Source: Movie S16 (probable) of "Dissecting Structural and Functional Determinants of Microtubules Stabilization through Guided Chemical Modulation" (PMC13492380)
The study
The authors stabilize microtubules with paclitaxel, paclitaxel derivatives or the GTP analogue GMPCPP, which give different lattice structures, and test how motors and the neuronal protein Tau interact with them.

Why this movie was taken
It belongs to a cell-free TIRF series. Label-free microtubules of porcine brain tubulin (2% biotinylated) are fixed to a coverslip in a flow chamber and purified Tau-mCherry is added, at 10 nM and then 40 nM in a second video. Here they are probably GMPCPP-stabilized with 10 nM Tau; neither is labelled. Orange is presumably Tau-mCherry fluorescence, so filaments are seen through bound Tau. Single panel, one image every 7 s, clock from 00:00:00 to 00:03:58 (about 4 min). Scale bar 5 µm.

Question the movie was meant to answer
How is Tau distributed along these microtubules, and does its amount or pattern change over time?

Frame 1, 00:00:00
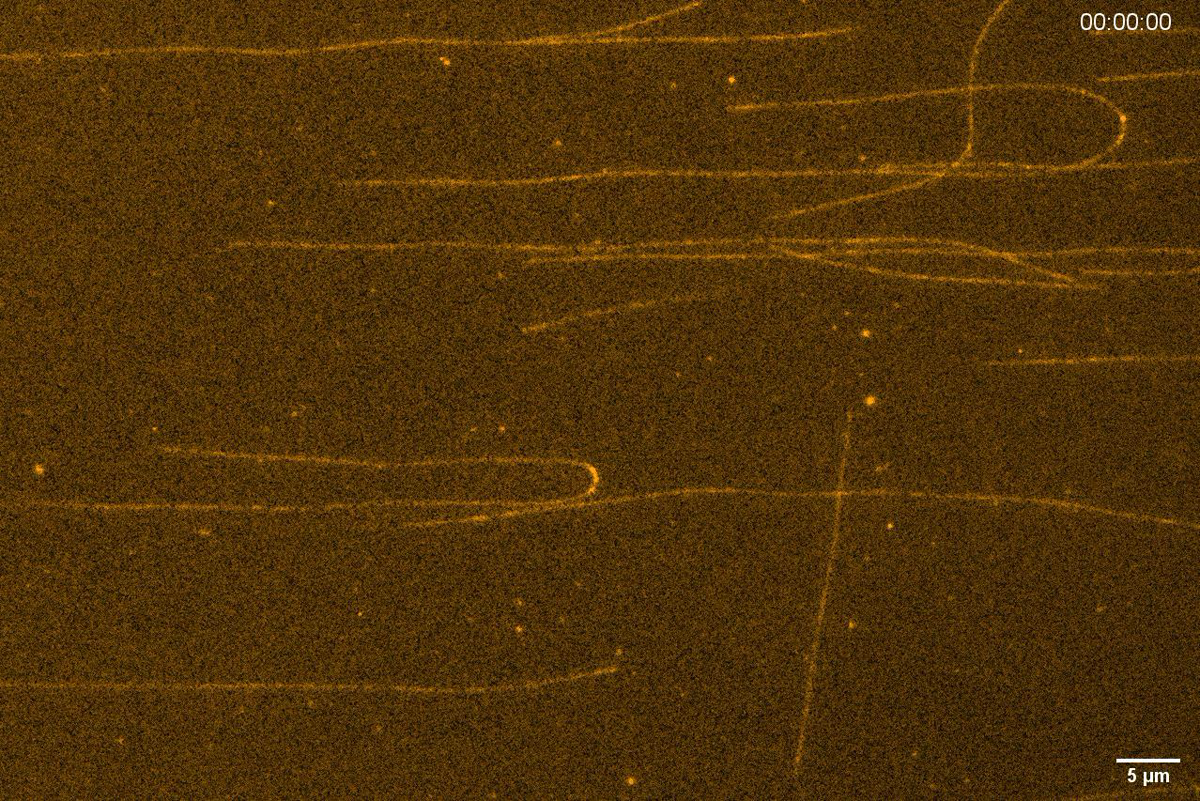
Tau, an intrinsically disordered neuronal protein, binds the outer surface of microtubules through its repeat region, bridging tubulin dimers along protofilaments. Individual molecules bind, diffuse and detach, but in other work Tau on permissive lattices also assembles cooperatively into sharp-edged, dense patches called envelopes, which compact the lattice beneath. GMPCPP, the likely stabilizer here, holds tubulin in an expanded state that generally disfavours such assembly, so the test is whether Tau stays diffuse or condenses into domains. No motors or free tubulin are described, so changes along a filament should mainly reflect Tau exchange.

At the start, Tau-mCherry already decorates the label-free microtubules along their visible lengths, so binding began before this frame. Coverage is weak and slightly grainy, without clear envelope boundaries, which fits sparse, dispersed binding at about 10 nM. Many microtubules lie roughly parallel, probably aligned by flow before anchoring. Tau signal is strongest at the tight hairpin bend in one microtubule, and a second, broader bend is also somewhat enriched. Tau may prefer the strained, curved lattice there, whereas brightening where filaments overlap or run together may simply be summed signal. Isolated spots off the filaments are probably Tau clusters adsorbed to the glass.

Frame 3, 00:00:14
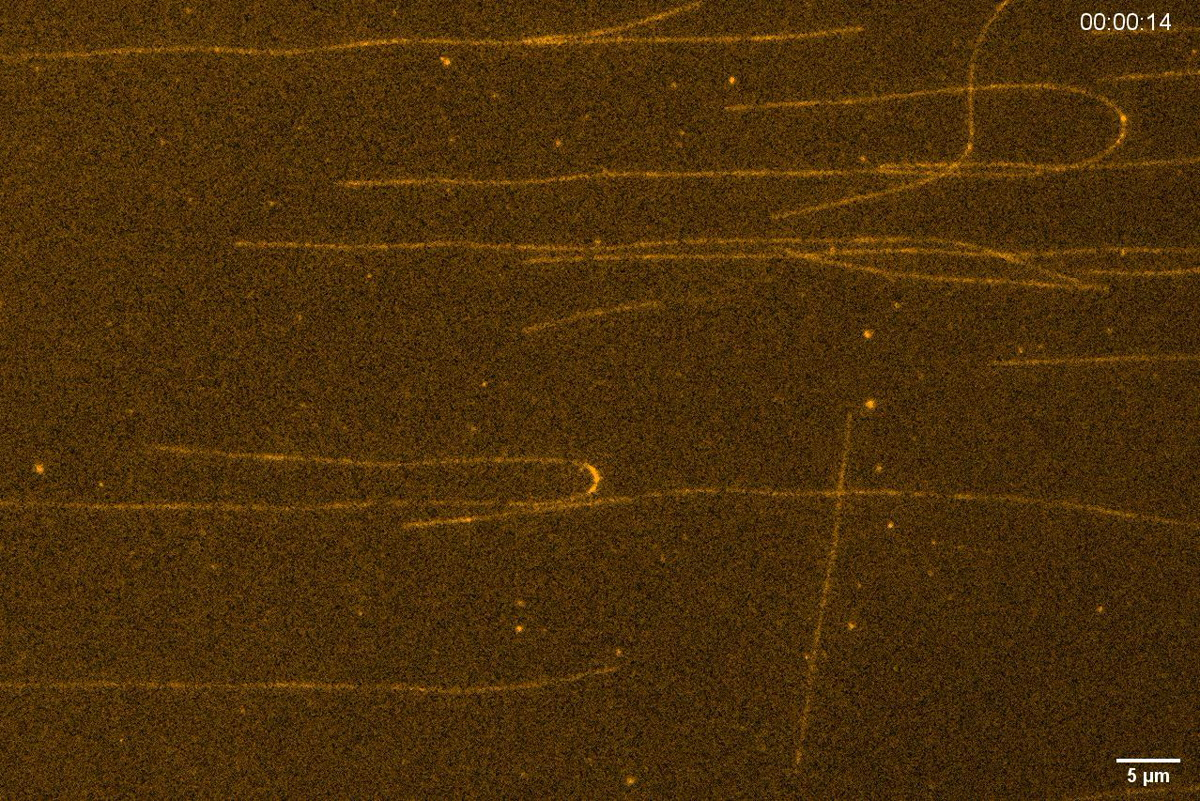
Tau binding looks close to steady state over these 14 s: the microtubules neither gain nor lose coverage clearly, and no sharp-edged envelope nucleates or spreads. Individual Tau molecules are probably still exchanging and diffusing, because the faint graininess along the filaments rearranges between frames, although camera noise contributes and single events cannot be resolved at one image every 7 s.

The tight hairpin keeps its Tau enrichment in every frame, so it is a persistent local feature rather than a chance cluster. Curvature preference or lattice damage at the bend could each explain it.

Some filament ends and the short, isolated microtubule change in visibility. Without free tubulin, growth is unlikely; loosely tethered segments probably shift slightly or move within the shallow TIRF field. Several faint spots off the filaments come and go, consistent with transient Tau adsorption to the glass, while the brightest ones stay put.

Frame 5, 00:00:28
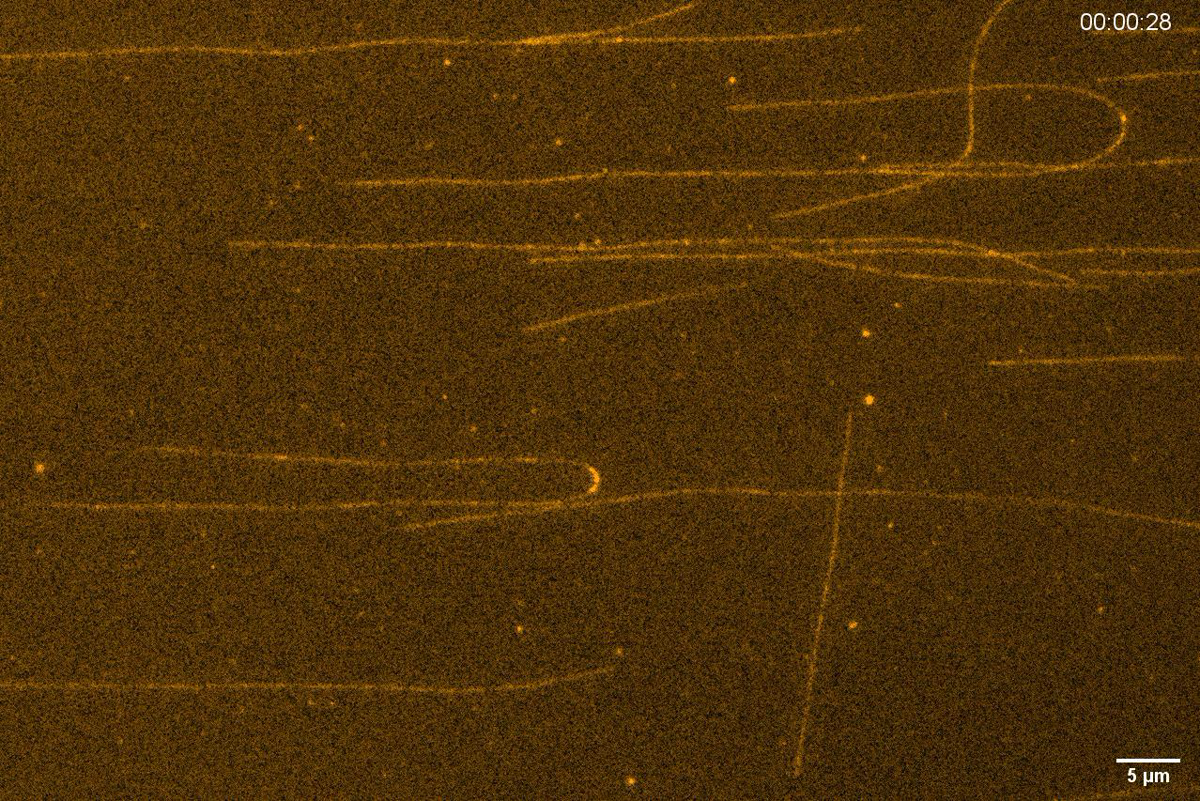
Tau coverage stays near steady state, with no filament brightening overall and no dense patch spreading along one, so cooperative envelope assembly is still not evident at this low Tau level.

The clearest change is mechanical. The short isolated microtubule shows about 6-7 µm more of its length, most of it appearing within 7 s, by 0:21. That is far faster than tubulin addition, typically a few µm per minute, and a faint continuation was already there at 14 s. Between 0:21 and 0:28 this loosely tethered end also shifts sideways by about 0.7 µm while the other end stays fixed, so it is probably swinging and has settled toward the glass, where Tau-mCherry is excited. Other ends, such as that of the lower long microtubule, fade, probably by lifting rather than depolymerizing or losing Tau.

Tau remains concentrated at the tight hairpin. On the broader bend, the enrichment is mainly one persistent spot rather than the whole curve, which refines the first note: a local defect or adsorbed Tau cluster could explain it as well as curvature.

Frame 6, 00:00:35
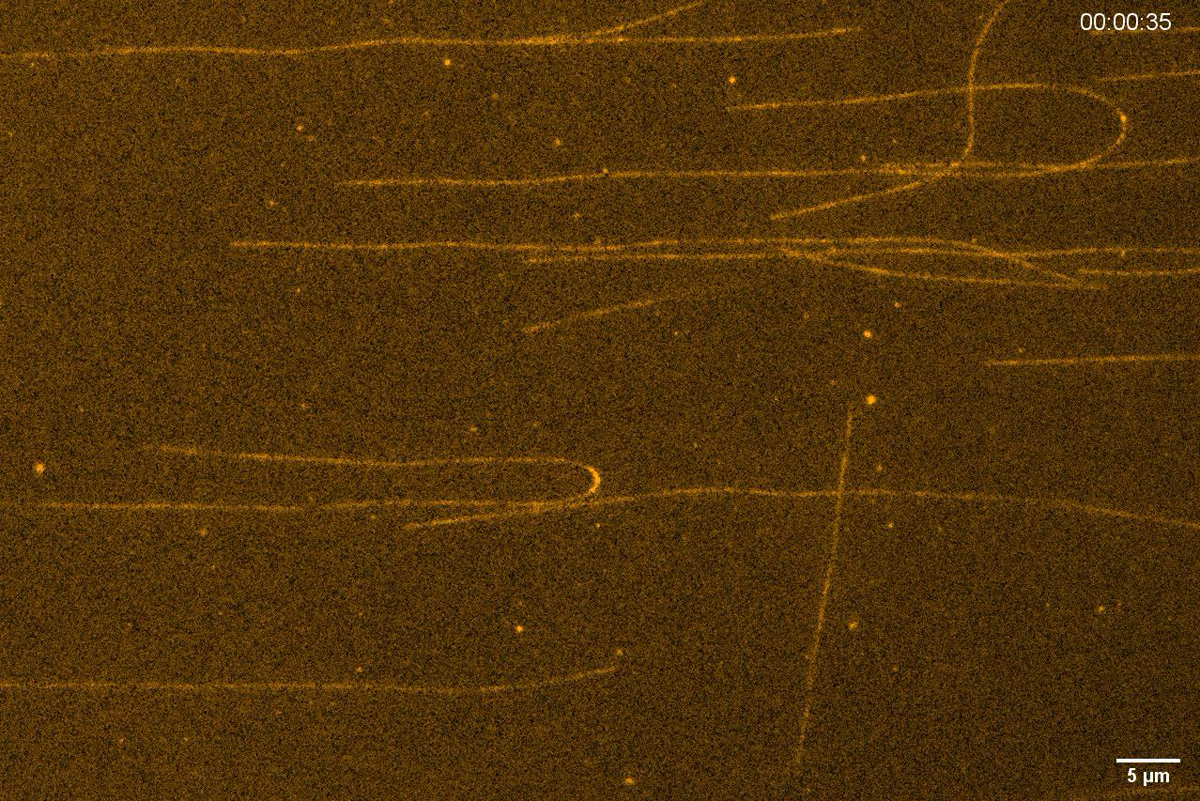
The short isolated microtubule has reversed its earlier change: about 6 µm at its loosely tethered end has faded within 7 s, leaving only a faint trace. GMPCPP-stabilized microtubules normally shorten far more slowly than this, and the same stretch appeared just as abruptly before. The reversal therefore supports a flexible end swinging into and out of the shallow excitation layer, rather than growth and disassembly or Tau binding and release.

Tau otherwise remains dispersed, with no envelope forming. Small bright spots on the paired microtubules have weakened, consistent with small Tau clusters detaching or moving, while the tight hairpin keeps its enrichment. A narrow dim gap has appeared along the lower limb of that hairpin; it could be sparse Tau, a slightly lifted segment or a break, and one frame cannot distinguish these.

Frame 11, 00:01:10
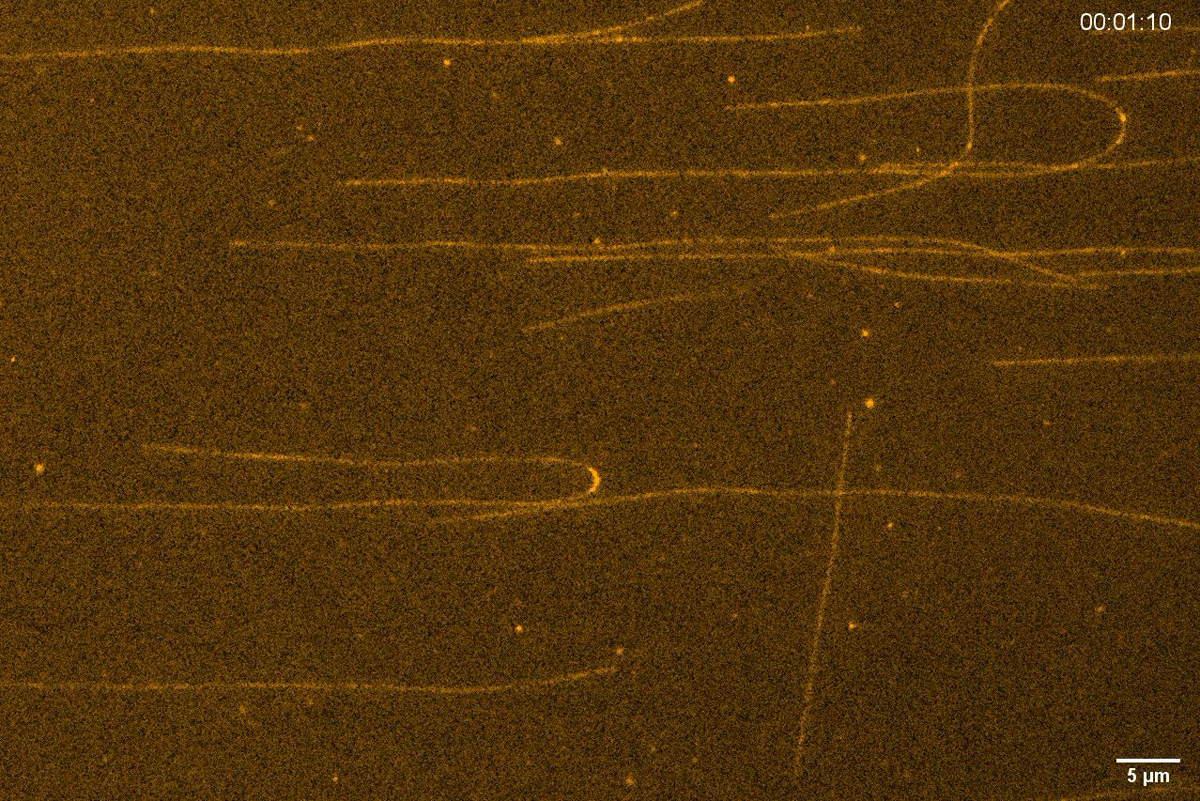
Tau binding stays at a dispersed steady state for another 35 s: coverage neither builds up nor drains away along the microtubules, and no dense patch nucleates and spreads. With 10 nM Tau on a probably expanded GMPCPP lattice, binding and release appear balanced without cooperative condensation.

The narrow gap in the hairpin's lower limb has filled in, so it was not a lasting break; brief local lifting or a chance shortage of bound Tau fits better. The hairpin's curved tip keeps its Tau enrichment throughout, supporting a stable feature of the bend or its lattice.

A small Tau spot on the paired microtubules, which I suggested had detached or moved, brightened again at the same place and persisted. It is more likely a fixed cluster or a preferred site where Tau exchanges.

The short isolated microtubule's loose end does not only fade and reappear: it bows to one side by 0:42, is back by 0:49 and bows again by 1:03, moving roughly 0.7 µm each time about its fixed end. Thermal bending through the shallow TIRF layer would do this; growth and shrinkage would not.

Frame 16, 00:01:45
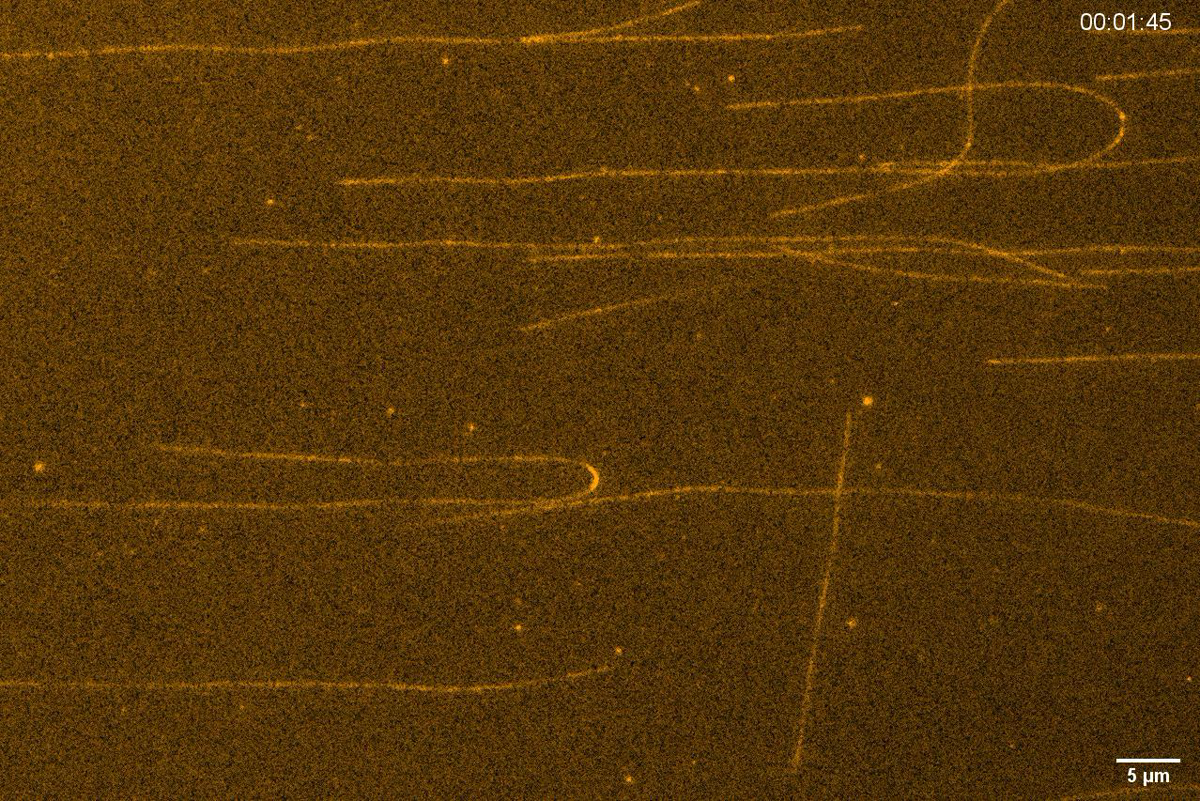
Tau remains in a dispersed steady state through 1:45: the microtubules show no sustained gain or loss of coverage, and no dense patch spreads along them. An envelope, once nucleated, would be expected to extend along the lattice, so the continued absence of one suggests that cooperative assembly is disfavoured here, by the low Tau level, the probably expanded GMPCPP lattice, or both.

Tau stays concentrated at the tight hairpin without spreading into its straight limbs, consistent with a locally distinct lattice. The broad bend's spot persists but is weaker by the end, so its Tau content or position in the excitation layer may vary. Where two microtubules meet at the top, a small spot becomes clear at about 1:31 and is still there at 1:45. The filament end there may have settled and added its signal, or a little Tau may have gathered.

On the glass, one of the brightest Tau spots, above the steep crossing microtubule, vanishes between 1:10 and 1:17 and does not return in this interval; two weaker spots are lost by 1:24 and 1:31. So bright a cluster should bleach in many small steps, so its loss within 7 s fits the whole cluster releasing from the glass; for the weaker spots bleaching remains possible.

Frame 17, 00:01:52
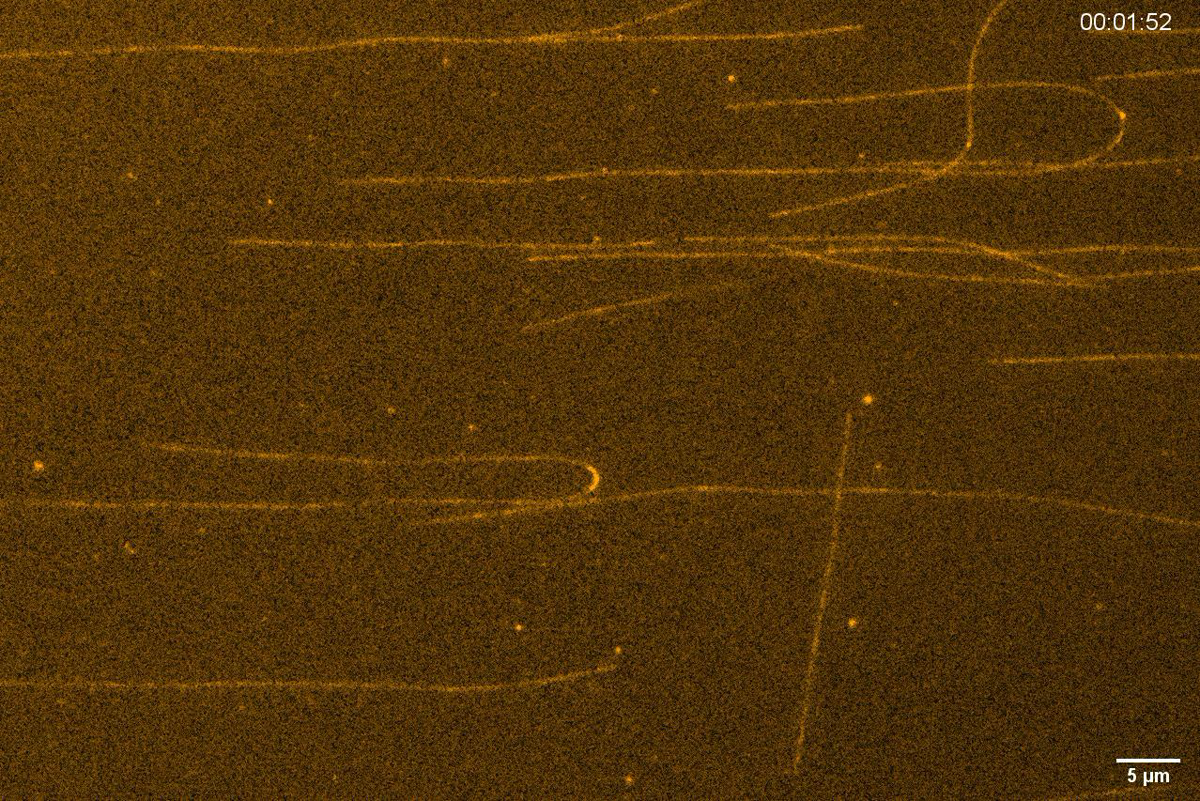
Tau still exchanges around a dispersed steady state over these 7 s: the microtubules keep similar overall coverage, and no dense patch spreads along them.

Short stretches of weak Tau signal shift position. One gap in the lower of the paired microtubules fills in, while new ones open in its upper neighbour and in the lower limb of the tight hairpin. With so few Tau molecules bound, binding and release could leave brief bare stretches, but noise or slight lifting from the glass could look the same. Their rapid filling and reopening argues against lasting breaks or exclusion of Tau from fixed lattice domains.

The broad bend's Tau spot is sharp and bright again, so its earlier weakening was not a lasting loss; the tight hairpin's enrichment stays confined to its curved tip. By contrast, the spot where two microtubules meet at the top has faded. Tau release, bleaching or lifting of a filament end could explain this.

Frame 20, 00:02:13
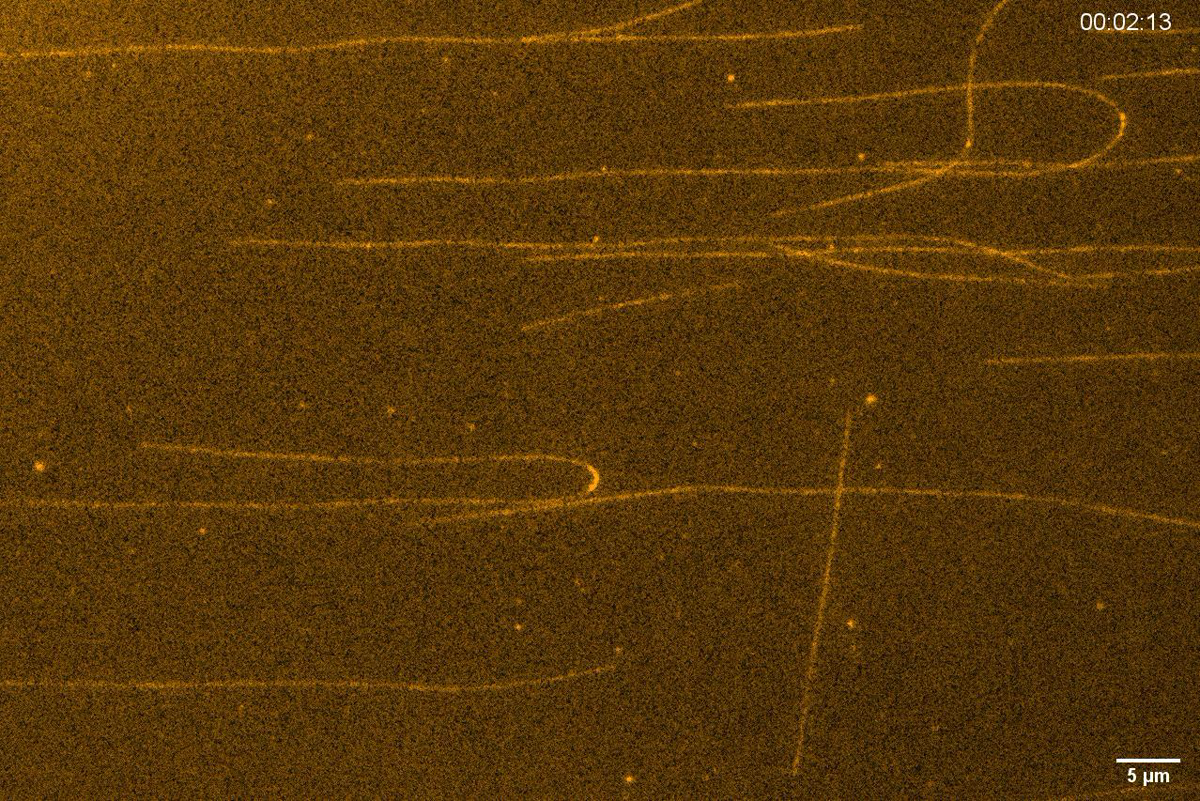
Tau keeps exchanging around a dispersed steady state: gaps in its signal open and close within one or two frames, and no dense patch spreads. The earlier gaps in the upper paired microtubule and the tight hairpin's lower limb have filled. In the hairpin's upper limb, one gap appears near the free end at 1:59 and another nearer the bend at 2:06, and both are largely filled by 2:13. Such short-lived gaps at differing positions fit chance Tau depletion or brief lifting better than breaks or fixed Tau-excluding domains.

A Tau spot on the right-hand part of the paired microtubules stands out at 2:06 and is weak in the frames before and after. The same site was already marked at 0:07, 1:17 and 1:38, so it is probably a place that recaptures Tau, or a fixed cluster that blinks or moves in height, rather than a chance landing. The tight hairpin and broad bend keep their local enrichment, while the short microtubule's loose end is again clear from 2:06, probably held closer to the glass.

The background brightens toward the upper left, so slightly brighter filaments there do not demonstrate added Tau.

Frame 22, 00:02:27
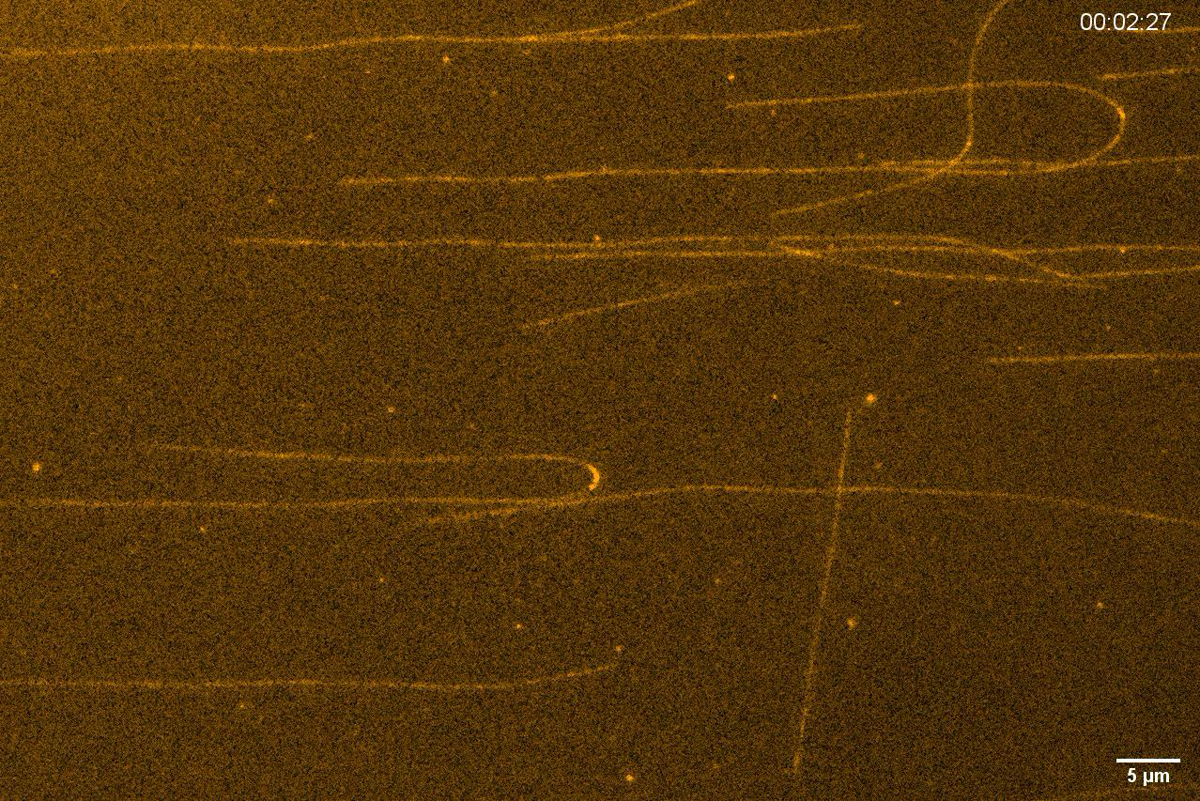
Tau remains near its dispersed steady state for another 14 s: the microtubules show no sustained gain or loss of coverage, and no dense patch spreads along them.

Turnover shows mainly at small, point-like sites. A Tau spot appears at the free end of the broadly bent microtubule at 2:20 and is gone by 2:27, while the recurring spot on the right-hand part of the paired microtubules brightens again by 2:27. Neither grows into a domain, so small clusters or a few molecules binding briefly is more likely than envelope nucleation. The sharply curving microtubule that crosses the broad bend keeps a small Tau spot at its bend, and the tight hairpin's tip keeps its strong Tau signal, so local enrichment at bends lasts longer than the spots elsewhere.

On the glass, new spots become visible at 2:27, one of them near the upper end of the steep crossing microtubule, consistent with Tau adsorption. The short microtubule's loose end is fainter again.

